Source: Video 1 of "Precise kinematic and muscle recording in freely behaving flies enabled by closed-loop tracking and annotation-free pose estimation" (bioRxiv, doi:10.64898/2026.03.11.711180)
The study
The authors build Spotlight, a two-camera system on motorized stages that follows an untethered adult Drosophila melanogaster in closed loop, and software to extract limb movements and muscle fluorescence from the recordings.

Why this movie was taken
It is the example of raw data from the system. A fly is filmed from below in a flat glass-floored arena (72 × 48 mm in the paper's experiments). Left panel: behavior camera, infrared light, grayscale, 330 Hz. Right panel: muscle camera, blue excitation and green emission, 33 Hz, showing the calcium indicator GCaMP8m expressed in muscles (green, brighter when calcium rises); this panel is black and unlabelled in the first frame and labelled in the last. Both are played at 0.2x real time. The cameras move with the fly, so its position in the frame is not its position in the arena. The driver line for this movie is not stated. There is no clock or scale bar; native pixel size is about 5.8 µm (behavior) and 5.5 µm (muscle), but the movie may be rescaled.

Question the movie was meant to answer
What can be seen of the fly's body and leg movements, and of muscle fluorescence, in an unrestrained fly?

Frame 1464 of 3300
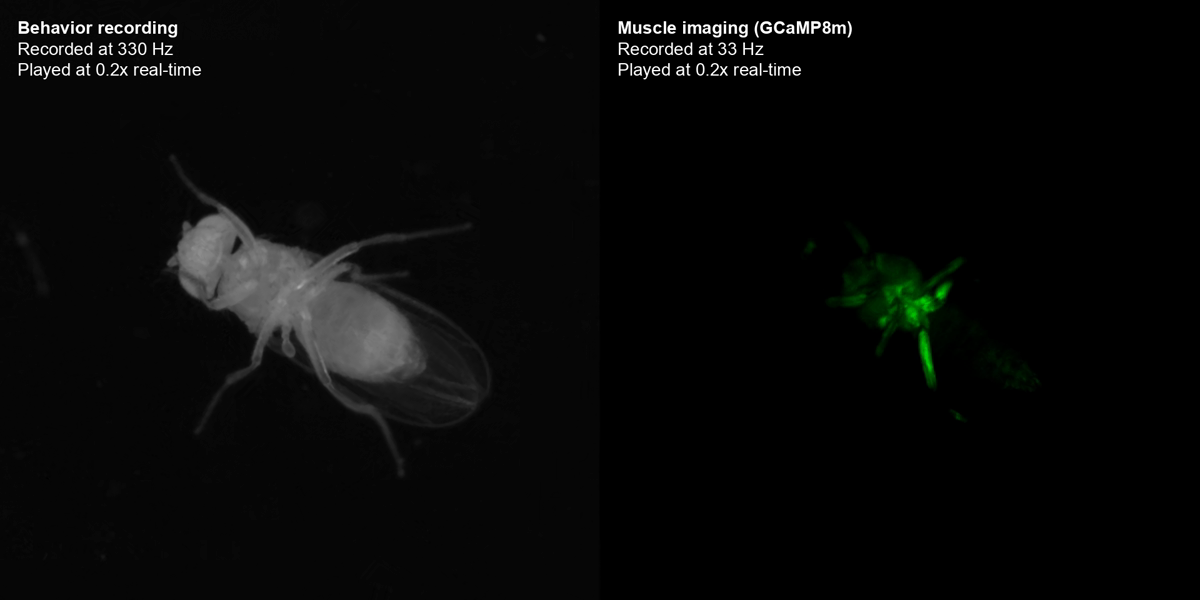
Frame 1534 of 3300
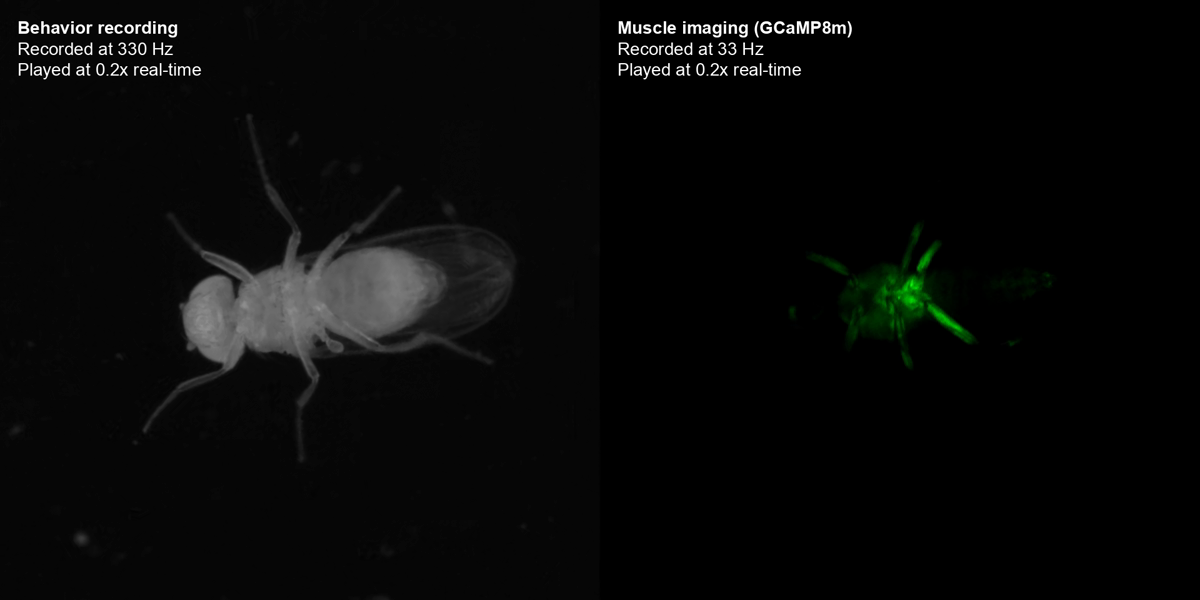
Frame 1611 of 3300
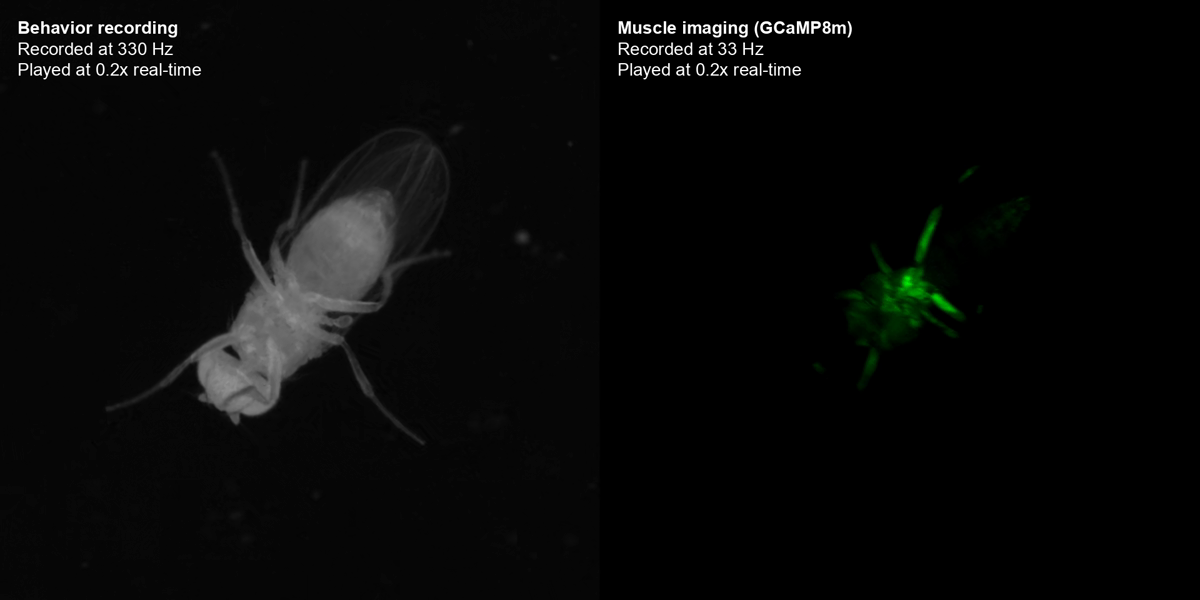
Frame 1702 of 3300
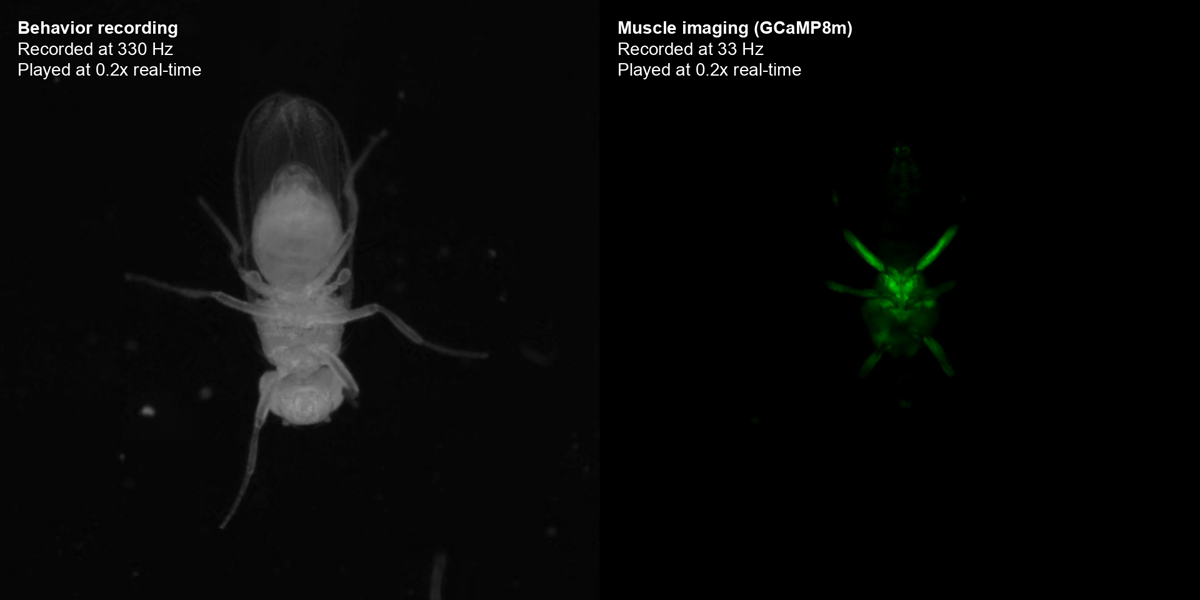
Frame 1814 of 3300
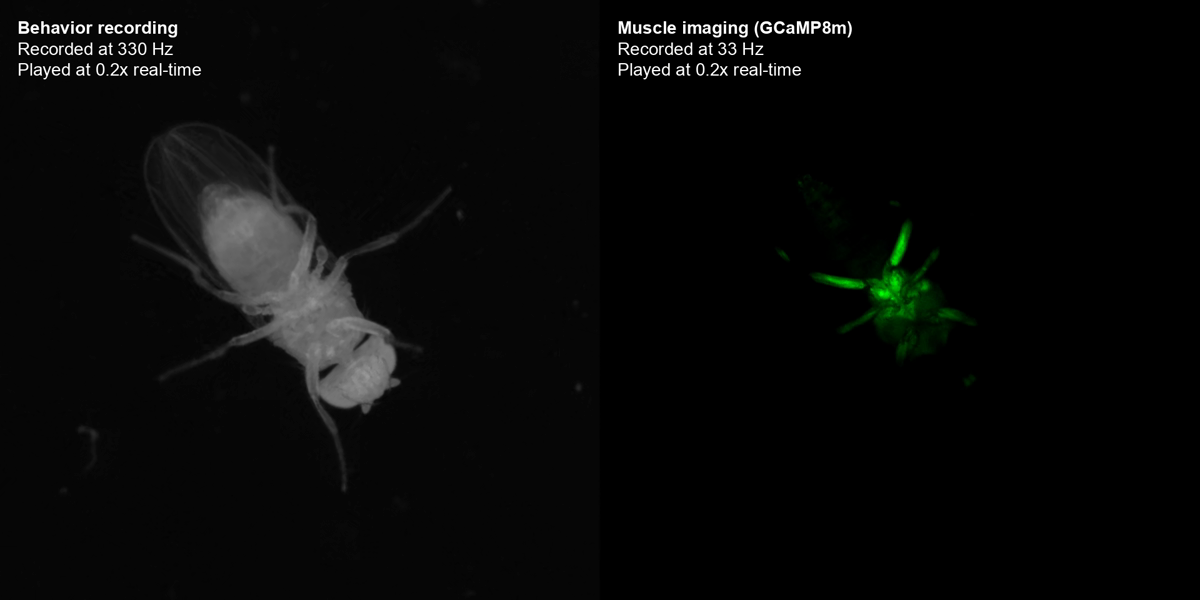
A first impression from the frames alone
Front-leg calcium signal separates two walking modes better than turning itself does. SEEN: front-leg segments are clearly bright during braking, tilting, pivoting and nose-up episodes (for example frames 189, 283, 660, 2450, 2638, 3074, 3109). During fast tripod walking (about 1534-2261, and again 2921-3015) they are dim beside strongly lit hind femora, although the fly turns a great deal in both modes. Stride also shortens from about 36 to 25-31 frames on entering the fast mode. KNOWN: insect front and hind legs contribute differently to braking and propulsion. INFERENCE: front-leg recruitment may mark braking, support or reorientation, while hind legs power forward travel. Body pitch or height may instead change how front-leg segments face the camera.

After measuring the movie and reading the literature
Front-leg base glow follows rearing more than turning
In one fruit fly filmed from below for ten seconds, the bases of the front legs looked more than twice as bright when it tipped its nose up as when it ran level, while the outer front-leg segments did not brighten; without a control fly, muscle activity cannot be separated from the changed viewing angle.

What is missing comes first: no calcium-insensitive control fly that walks and rears is available, and this is one fly for ten seconds. What follows is a description plus inference.

Seen from below, each femur glows as a rod and the leg bases lie under the thorax. The first reader saw bright front legs in braking, tilting and pivoting, and dim ones in fast tripod walking. I measured segment brightness, body foreshortening, arena speed from dust, and turning.

The contrast holds for the front-leg bases: median 139 when the body is foreshortened, 73 in level walking at moderate speed, 58-59 in fast level walking, 37 nearly standing. It recurred in 6 of 6 strong foreshortening episodes and 8 of 10 moderate ones; 5 of 13 bright events came without comparable foreshortening. It does not hold for the front femora, which read 38 nose-up, 58 level slow and 47 level fast.

The images suggest why. In the cited episodes the fly nearly stops, its projected length falls to about 240 px, the mouthparts face the camera, the middle legs reach forward, and blurred coxae and folded front legs appear beside the head. That looks like rearing.

Turning showed no effect in regression and no sidedness, and the sharpest pivot had dim bases while turning; but the fastest-turning level frames were somewhat brighter (72 against 59). Braking is not supported: bases were 62 while slowing, 60 when steady, 76 when speeding up.

Calcium or viewing angle is undecided. The glow outlasted foreshortening in 7 of 7 episodes, partly through the display's frame hold. Onset lags, however, ranged from 0 to 78 frames. Hind femora faded during near-stillness, but the front bases did not; they fell earlier, while the fly slowed. The paper's GFP traces step with posture.

In level frames the front/hind femur ratio was 0.26-0.27 in 4 of 4 bouts of the long run and 0.31-0.42 in the 8 others. This looked like two modes, but the ratio also falls steadily with time since the last rear (rho -0.68 outside the run), so an after-effect of rearing explains it as well or better. Illumination loss is a proven hazard at 2245-2290.

The paper shows the clip as example data only, and the figures I opened plot no such relation. The nearest known work imaged femur muscle calcium in restrained flies. The modest conclusion: leg-base brightness tracks rearing posture more than turning, cause untested.

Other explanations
1. Geometry and focus only (0.4). FOR: coincides with visible re-angling and blur; no GFP fly. AGAINST: brightness outlasts foreshortening in 7 of 7; 5 of 13 bright events occur without length <266. Sharpness (0.081 against 0.089) does not decide.

2. Braking (0.1). AGAINST: level frames slowing down have base 62 (13 events), steady 60, accelerating 76 (21 events); regression on acceleration +0.42 (0.19 to 0.56). Carry-over from earlier rears could inflate the accelerating value.

3. Turning or pivoting (0.1). FOR: fastest-turn bin brighter (72). AGAINST: no regression effect, no sidedness, sharpest pivot dim while turning.

4. Uneven excitation, for the level effect (0.2). FOR: front cut-off at 2245-2290; padding shows the fly off-centre in some fast frames. AGAINST: the abdomen dims when fast (19 to 12), opposite to a fly leading the field, though abdomen tilt could do that.

5. After-effect of recent rears, for the level effect (0.5). FOR: ratio declines with time since rear (rho -0.68). AGAINST: it is confounded with speed (22 rising to 39), and the ratio is still 0.31-0.32 at 150-400 frames, longer than the roughly 0.2 s base fade.

6. Speed-graded hind-leg propulsion (0.25). FOR: hind femur rises with speed (0.67, 0.23 to 0.96). AGAINST: ratio does not follow speed within modes.

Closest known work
Nearest opened: PMC7347388 (read at the search terms): wide-field GCaMP6f imaging of femur muscles in one front leg of a restrained fly, with a GFP control that did not change with movement; it states that flies pull the body forward by flexing the front tibia. Same: fly leg-muscle calcium, recruitment depends on force and speed. Differs: restrained, one leg. What is left as new: a front-base versus hind-femur comparison across rearing and running in a free fly, one animal, uncontrolled.
PMC9114818 (not opened; abstract start): segment-specific motor activity in turning stick insects. Same: leg-specific context dependence. Differs: species, electrophysiology.
PMC5740276 (not opened; abstract start): forces and muscle activity in freely walking stick insects. Differs: load transfer between legs.
PMC4891706 (not opened; abstract start): fly gap climbing. Differs: no muscle recording.
PMC5704076 (not opened; abstract start): model of insect front-leg searching. Differs: model only.
Searches 21-23, 31, 32, 34, 35 found no equivalent comparison.

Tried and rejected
First dust-flow speed jumped; replaced by a smooth-path version checked by overlay. Panel registration ended at the edge of its scale range and was not used for measurement; regions were centred on the green hub. The level-frame ratio-speed correlation (-0.52) vanishes within modes. The claim that the front base fades while the fly stands still was tested and dropped. Saturation is small (at most 61 px per frame) and no progressive bleaching was seen.

